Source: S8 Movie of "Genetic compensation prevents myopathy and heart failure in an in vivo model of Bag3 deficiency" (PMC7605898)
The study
BAG3 mutations in people are linked to heart and skeletal muscle disease. The authors use CRISPR/Cas9 to make a zebrafish line with a 19-nucleotide deletion in exon 2 of bag3, which shifts the reading frame and introduces a premature stop codon. They examine heart and skeletal muscle in these embryos, and compare them with embryos in which Bag3 is reduced by an injected morpholino.

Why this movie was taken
It is part of the basic description of heart function in the mutant line. It films the heart of a living homozygous bag3-/- embryo with no morpholino injected. It is a single transmitted-light colour view; no fluorescent marker is described and nothing is labelled in the frames. The matching heart measurements (heart rate and ventricular fractional shortening) were made at 72 hours post fertilization, so this is probably the age here, but the caption does not give it. Frame interval, playback speed and scale are not given; many frames in the file are repeats.

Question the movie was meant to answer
How does the heart contract in an embryo homozygous for the bag3 mutation?

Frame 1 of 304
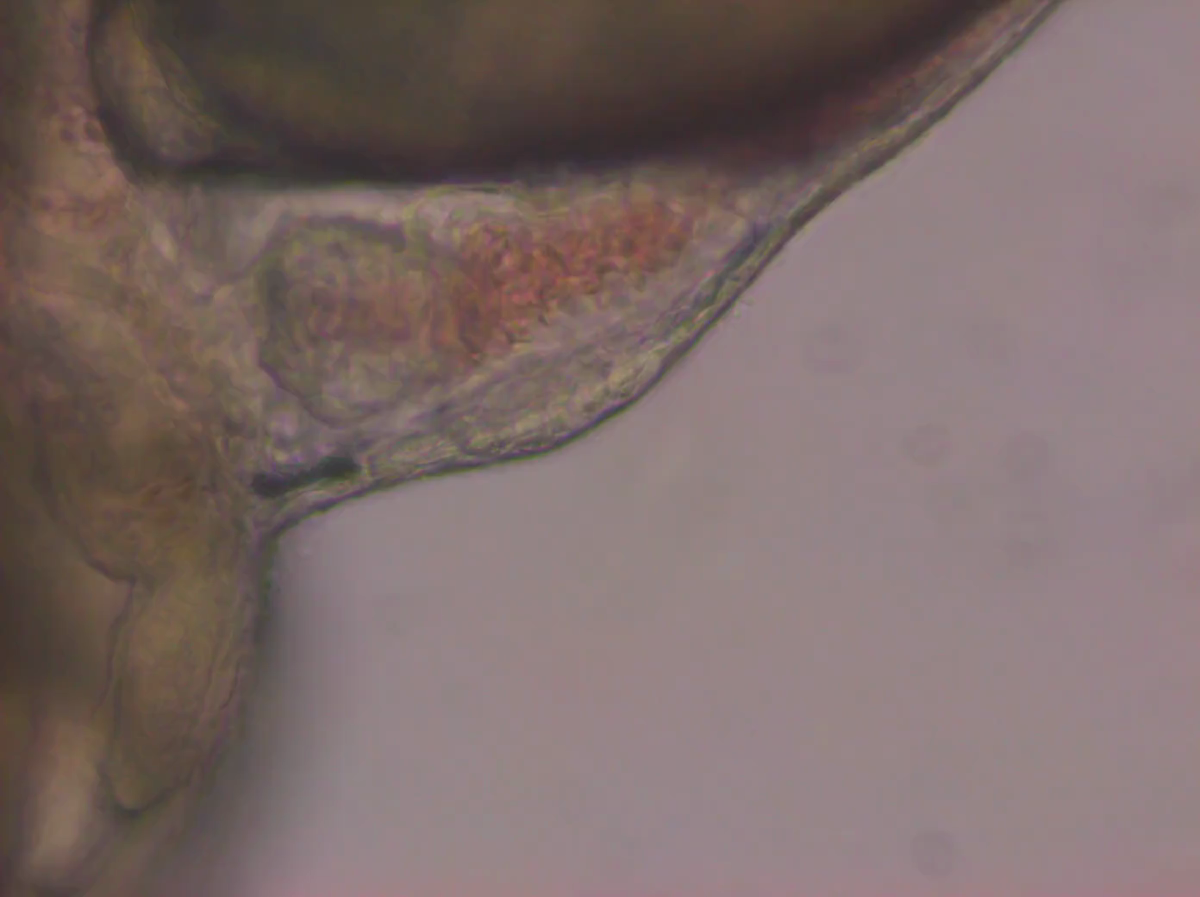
The embryo's heart lies in the pericardial cavity between the yolk and the thin ventral body wall, with the head on the ventricle's side. Venous blood crosses the yolk surface to the sinus venosus, fills the thin-walled atrium, and passes through the atrioventricular canal into the thicker-walled ventricle, which ejects it through the outflow tract toward the gills and body. Pacemaker cells at the venous pole normally start each beat, and a delay at the canal makes the ventricle follow the atrium.

Bag3 works with Hsp70 chaperones to clear damaged, load-bearing sarcomere proteins such as filamin, as shown in other muscle. The movie therefore asks whether a heart homozygous for the bag3 mutation can still contract, fill and empty.

Here the chamber nearer the yolk inflow, probably the atrium, is packed with red cells, their haemoglobin giving natural contrast. The rounded, thicker-walled chamber toward the head, probably the ventricle, holds a paler central core of blood. This fits a loaded atrium about to empty, or just starting to, but one frame cannot fix the phase. Both chambers have formed, blood has reached them, and the pericardium is not obviously swollen, so severe heart failure looks unlikely so far.

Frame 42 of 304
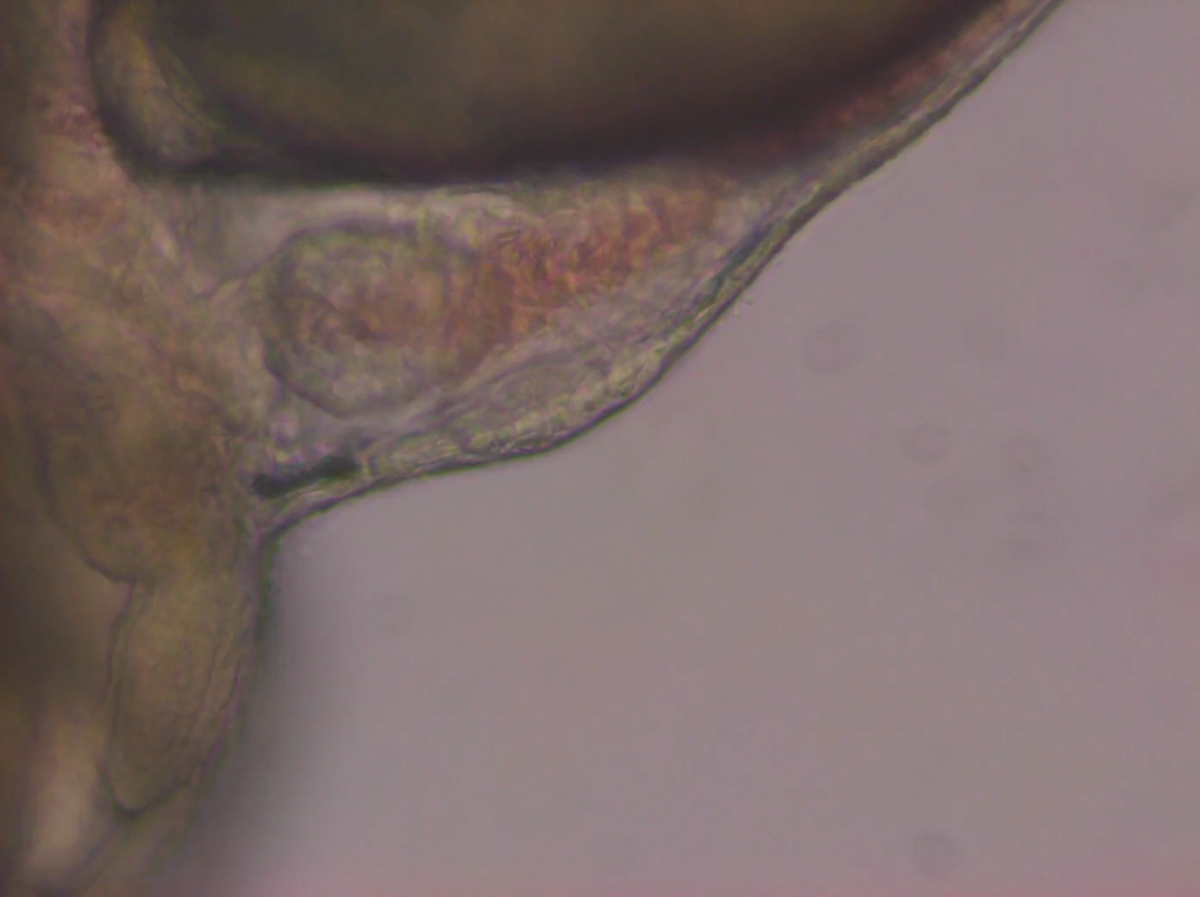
The mutant heart completes roughly one full beat, with the atrium and ventricle working in sequence. The atrium contracts first and drives its red cells through the atrioventricular canal, until it is nearly clear and the ventricle is packed with blood. The ventricle then squeezes: its blood pool shrinks to the narrow, pale core seen now, while the relaxing atrium refills. This order confirms the earlier chamber identities and suggests that excitation still crosses the canal with a delay.

Atrial emptying takes up a smaller share of the cycle than ventricular emptying and atrial refilling. Red cells reappear first at the atrium's venous end, which favours filling from the yolk side over large backflow from the ventricle, although slight leakage through the canal cannot be excluded.

The cardiomyocytes can therefore build working sarcomeres and generate useful force despite the bag3 mutation. Either Bag3 is dispensable for this at this stage, or other chaperones probably compensate; this movie cannot separate the two.

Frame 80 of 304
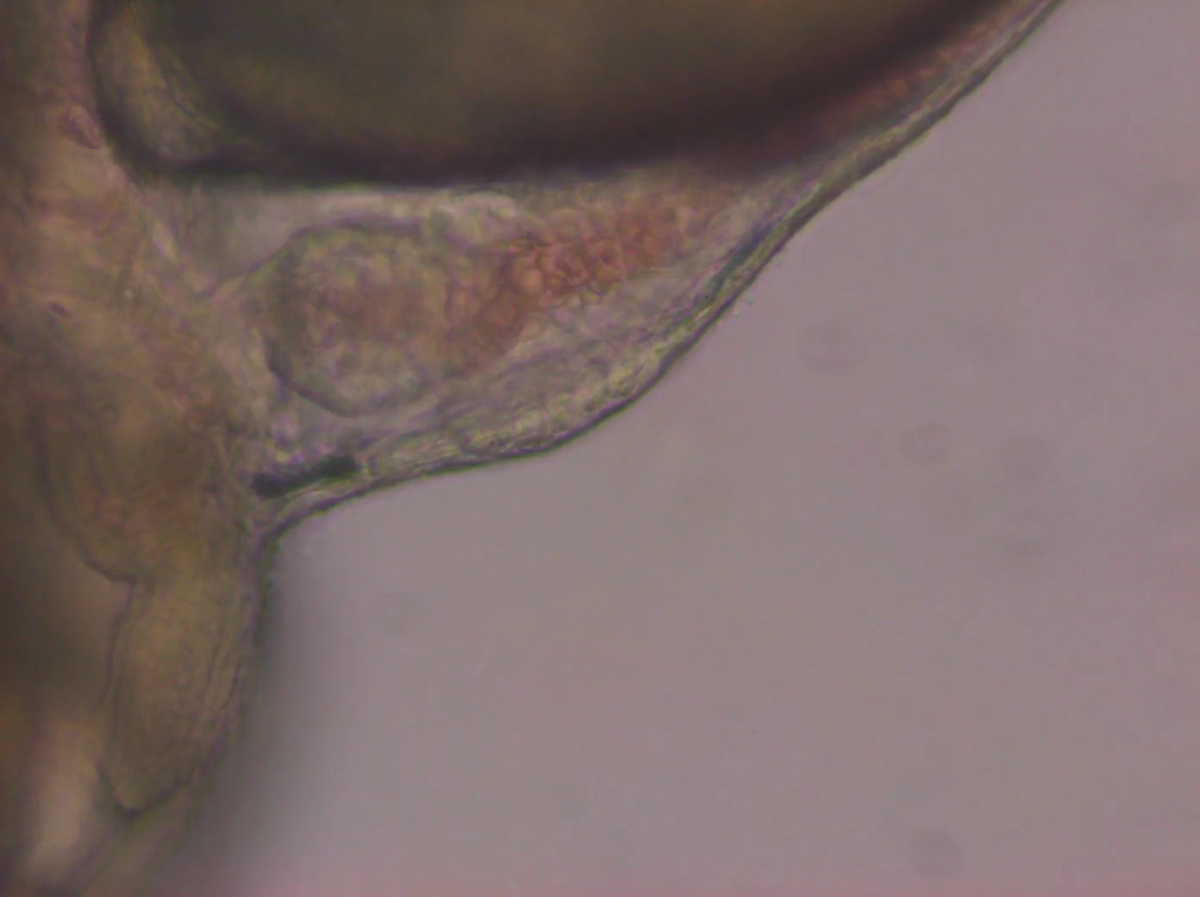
The mutant heart repeats the atrium-then-ventricle sequence, so its contraction looks rhythmic rather than a single lucky beat. The atrium, still loaded while the ventricle begins to take in blood, contracts quickly and pushes its red cells through the canal; a last rounded bolus lingers at the atrial side before the ventricle is densely filled. A pale gap then separates ventricular blood from cells newly entering at the venous end, supporting a canal that narrows or shuts during ventricular contraction and weakening the case for large backflow.

The ventricle empties more gradually. Its blood core fades while its outer contour shrinks only modestly, as expected if the myocardium thickens inward. By now it is nearly clear, and the atrium has refilled up to the canal, close to the phase one beat ago.

Both chambers therefore recover and relax enough to refill. Two beats cannot exclude subtle weakness or rhythm changes, and Bag3 loss might matter only under later or heavier load.

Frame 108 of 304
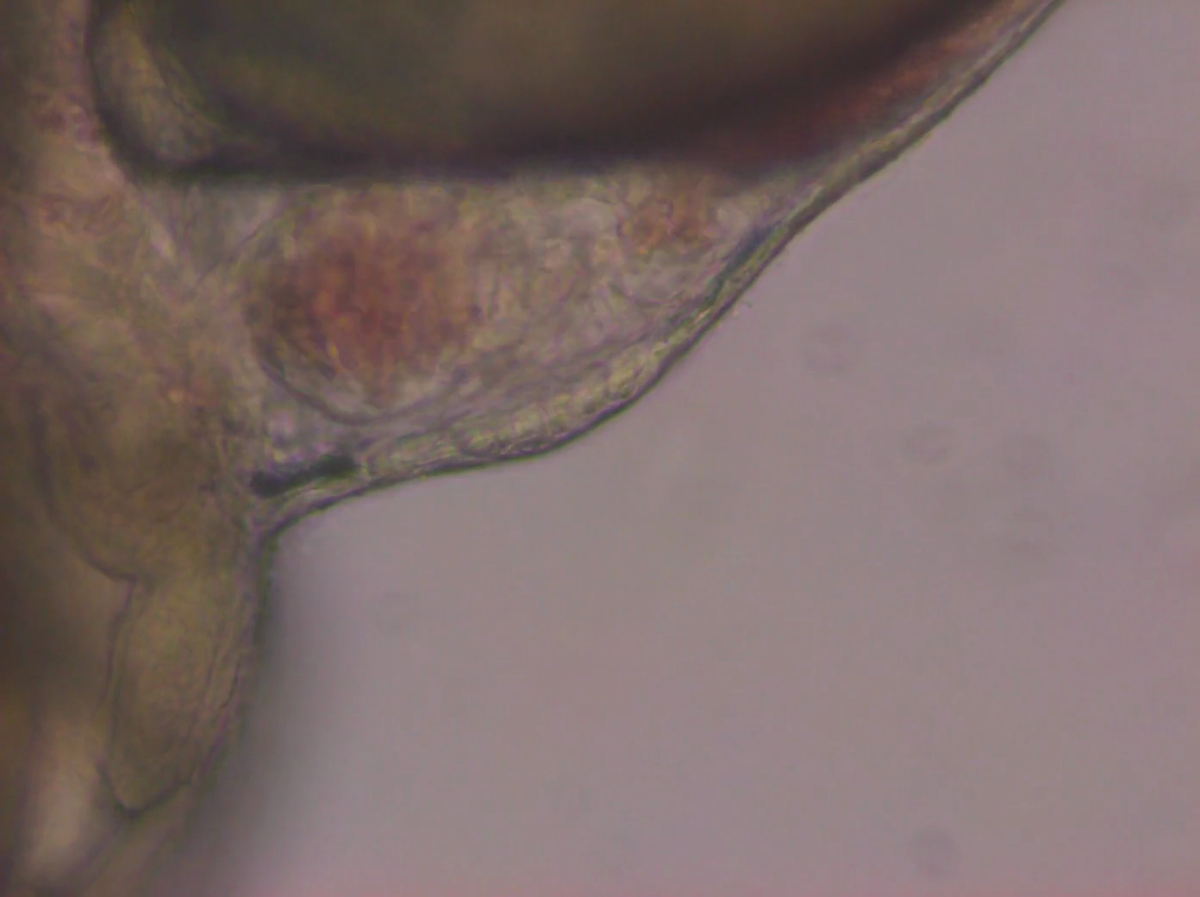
The mutant heart finishes ejecting and then refills its ventricle with a third atrial contraction, which shows how the atrium empties. The ventricle first loses most of its remaining pale blood core while the atrium fills back to its venous end. The atrium then clears from that end toward the canal: its red cells draw away from the yolk inflow while the ventricle is still nearly empty, then gather as a wedge at the canal as blood reaches the far side of the ventricle. This direction fits excitation starting in venous-pole pacemaker cells and spreading through the atrium, though blood movement is only indirect evidence of the electrical wave.

Now the ventricle is rounded and densely packed, its wall stretched outward, so its myocardium still relaxes enough to accept the atrial volume. The atrium is almost clear, with a few new cells at its venous end. Most blood therefore moved forward, although minor reflux into the veins cannot be excluded.

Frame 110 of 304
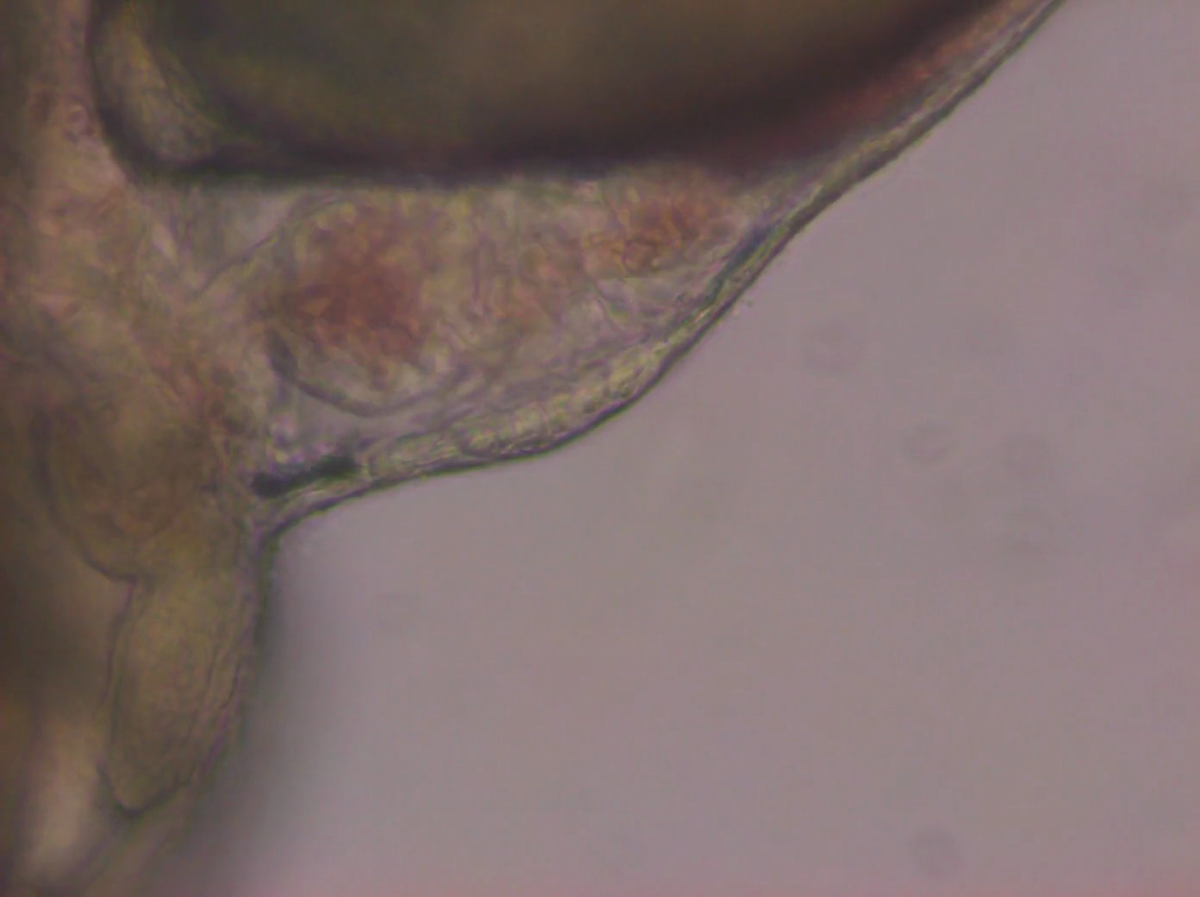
The mutant ventricle has now started its third ejection, while the relaxing atrium refills. Ventricular cardiomyocytes shorten together and pull the wall inward: the head-side wall has moved toward the canal, and the dense blood pool is narrower and paler, with a wider clear rim between blood and outer contour. That rim fits myocardium thickening as it shortens. Slightly more blood-tinted tissue on the head side of the ventricle may be blood leaving through the outflow tract, but the valve itself is not resolved.

At the same time, red cells build up at the atrium's venous end, and a fainter group appears nearer the canal. Venous filling probably explains both, helped by the room the shrinking ventricle leaves in the pericardial cavity. A small leak back through the canal could also supply the fainter group, since this whole change falls between two distinct images and its direction there cannot be followed.

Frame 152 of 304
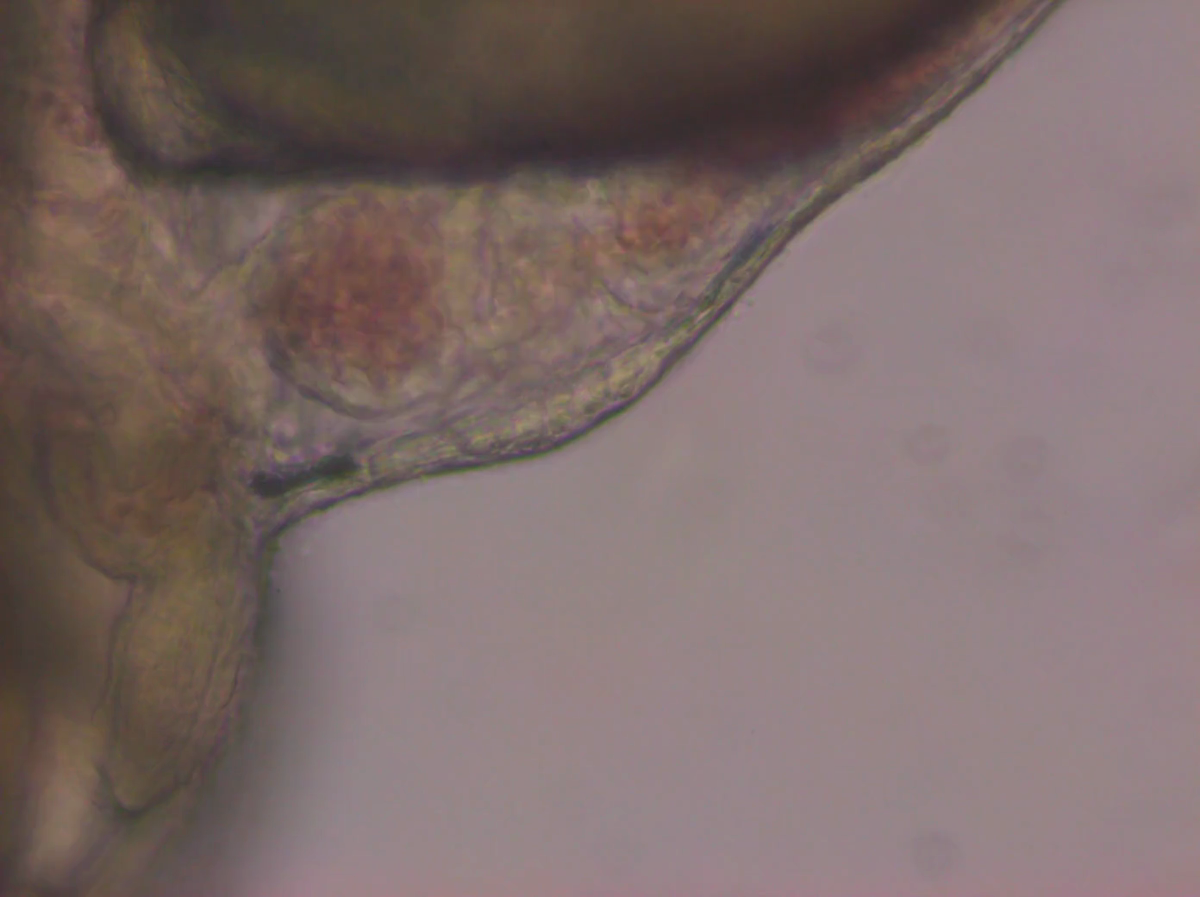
The mutant heart completes a fourth cycle and returns to almost the same phase, with the ventricle full and the atrium nearly empty, perhaps slightly earlier in ejection than at frame 110. The interval between full ventricles resembles the earlier ones, so pacing looks steady.

The ventricle first finishes ejecting: its blood pool fades to a trace, and its yolk-side wall pulls away from the yolk, opening a clear space that closes again on refilling. This displacement shows that the myocardium itself moves inward, not just that blood leaves. Meanwhile the relaxing atrium fills continuously from its venous end to the canal. Atrial contraction then sweeps the cells from the yolk end into a dense wedge at the canal, and the ventricle fills abruptly.

A clear gap now separates the packed ventricle from fresh venous cells, again arguing against large backflow. Repeated emptying and filling suggests that sarcomere shortening and relaxation, probably driven by normal calcium cycling, remain effective without intact bag3; mild weakness would need measurement against siblings.

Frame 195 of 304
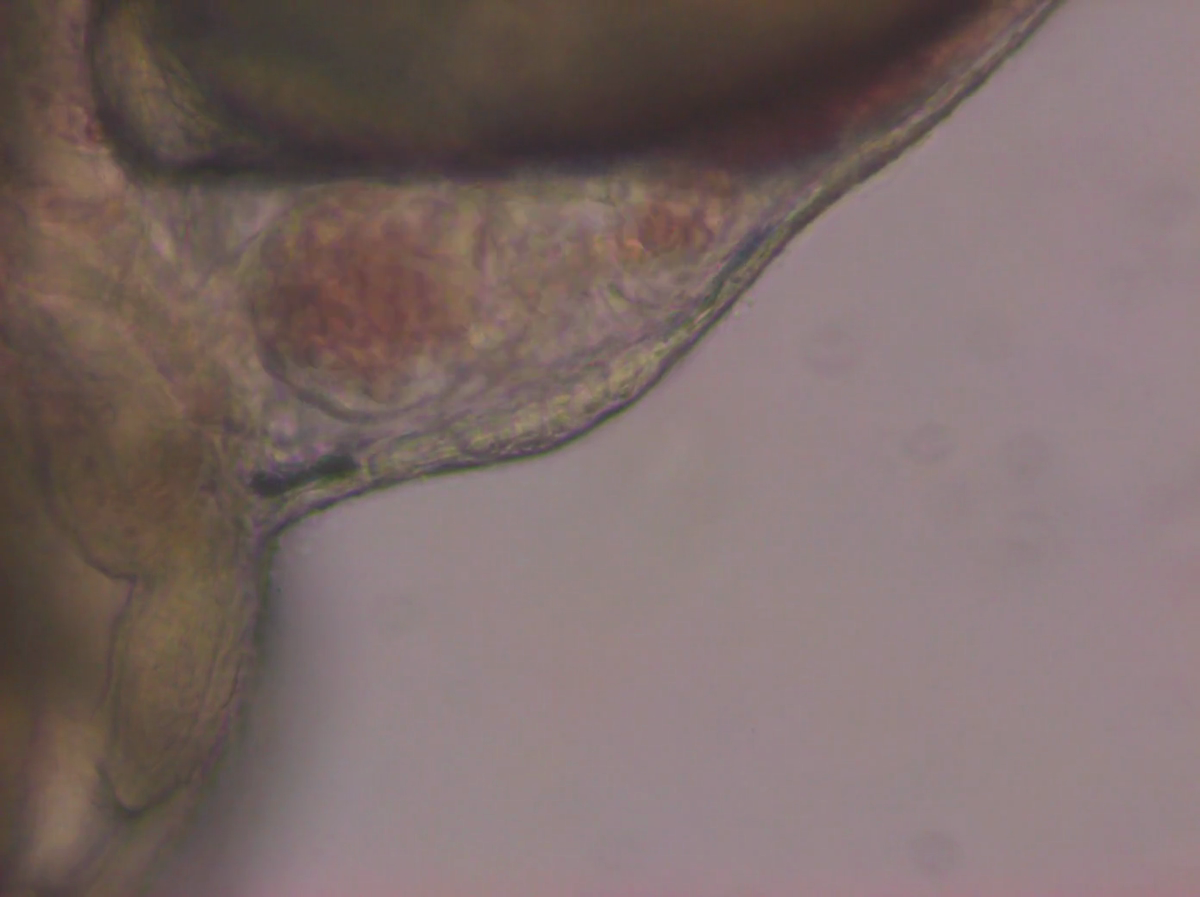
The mutant heart completes a fifth cycle at nearly the same interval, so pacing stays regular. As the ventricle ejects, its wall draws away from the yolk and its blood pool fades to a pale trace, while the atrium fills from its venous end to the canal.

Before refilling, the ventricular outline changes from rounded and taut to slack and angular, as it also did before earlier fillings, with only a tinted band reaching in from the canal. The cardiomyocytes are probably relaxing as calcium leaves the cytosol, and some early filling may begin. Most blood enters afterward, when the atrium empties from the yolk end and the ventricle swells abruptly. Normal adult zebrafish also fill the ventricle mainly during atrial contraction (PMC5278526), so this dependence need not reflect ventricular stiffness, though that comparison is with adults, not embryos.

One earlier inference needs tempering: the clear gap at the canal is lost by mid-ejection, when blood in the two chambers looks continuous. The chambers may simply overlap in this view, but slight valve leakage then cannot be excluded.

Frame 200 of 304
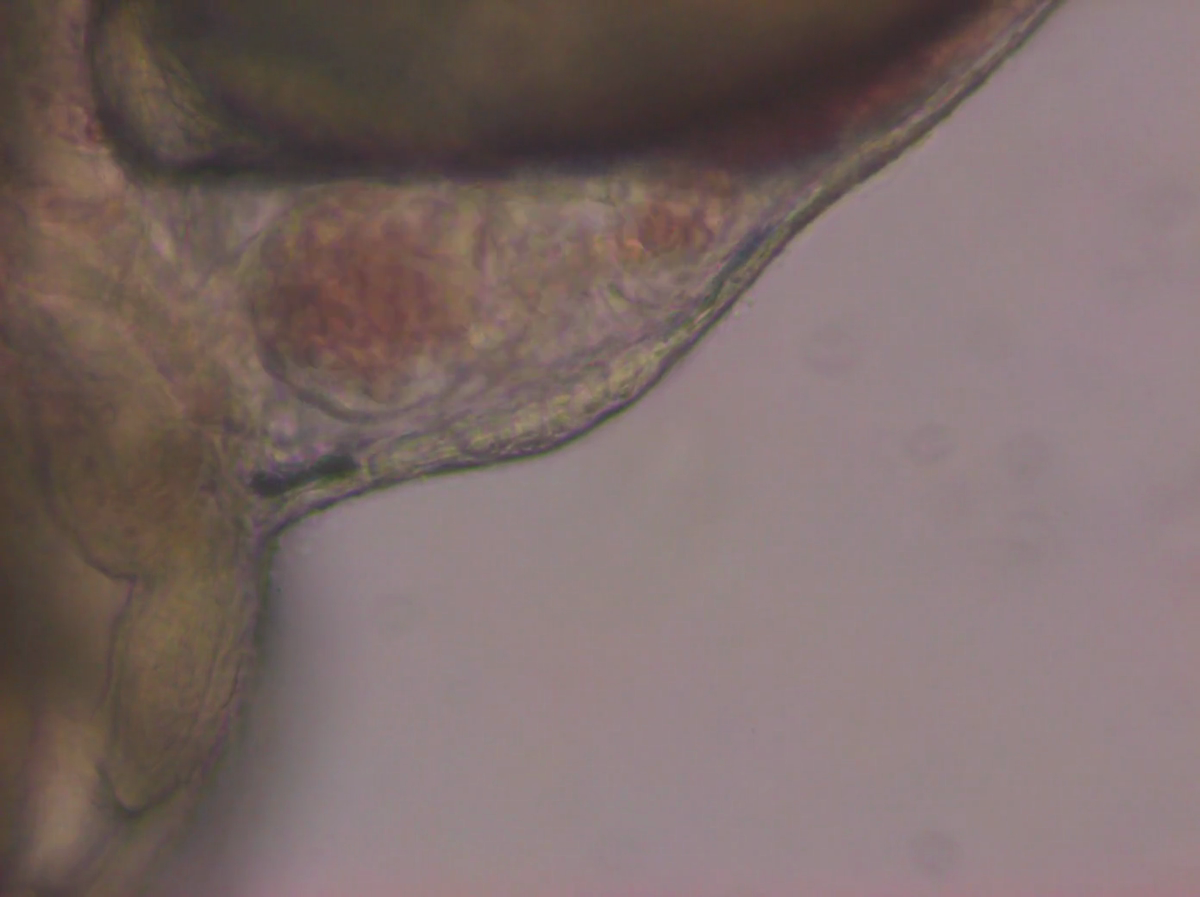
The mutant heart shows no new movement here. The ventricle stays packed with red cells, and the atrium is nearly clear apart from the small group at its venous end, so the heart remains near the turn from ventricular filling to ejection.

This is very probably one recorded image repeated, not a pause in the beat. Even individual red cells and the wall outlines keep their places, whereas a living heart in a real pause would still show some drift of blood or slow venous filling. It is therefore no evidence of a conduction block, a skipped beat or a prolonged diastole in the bag3 mutant.

The repeats do limit one earlier reading: the "abrupt" ventricular filling and the short share of the cycle given to atrial emptying rest on few distinct images, so their speeds are only approximate. The order of atrial then ventricular contraction still stands.

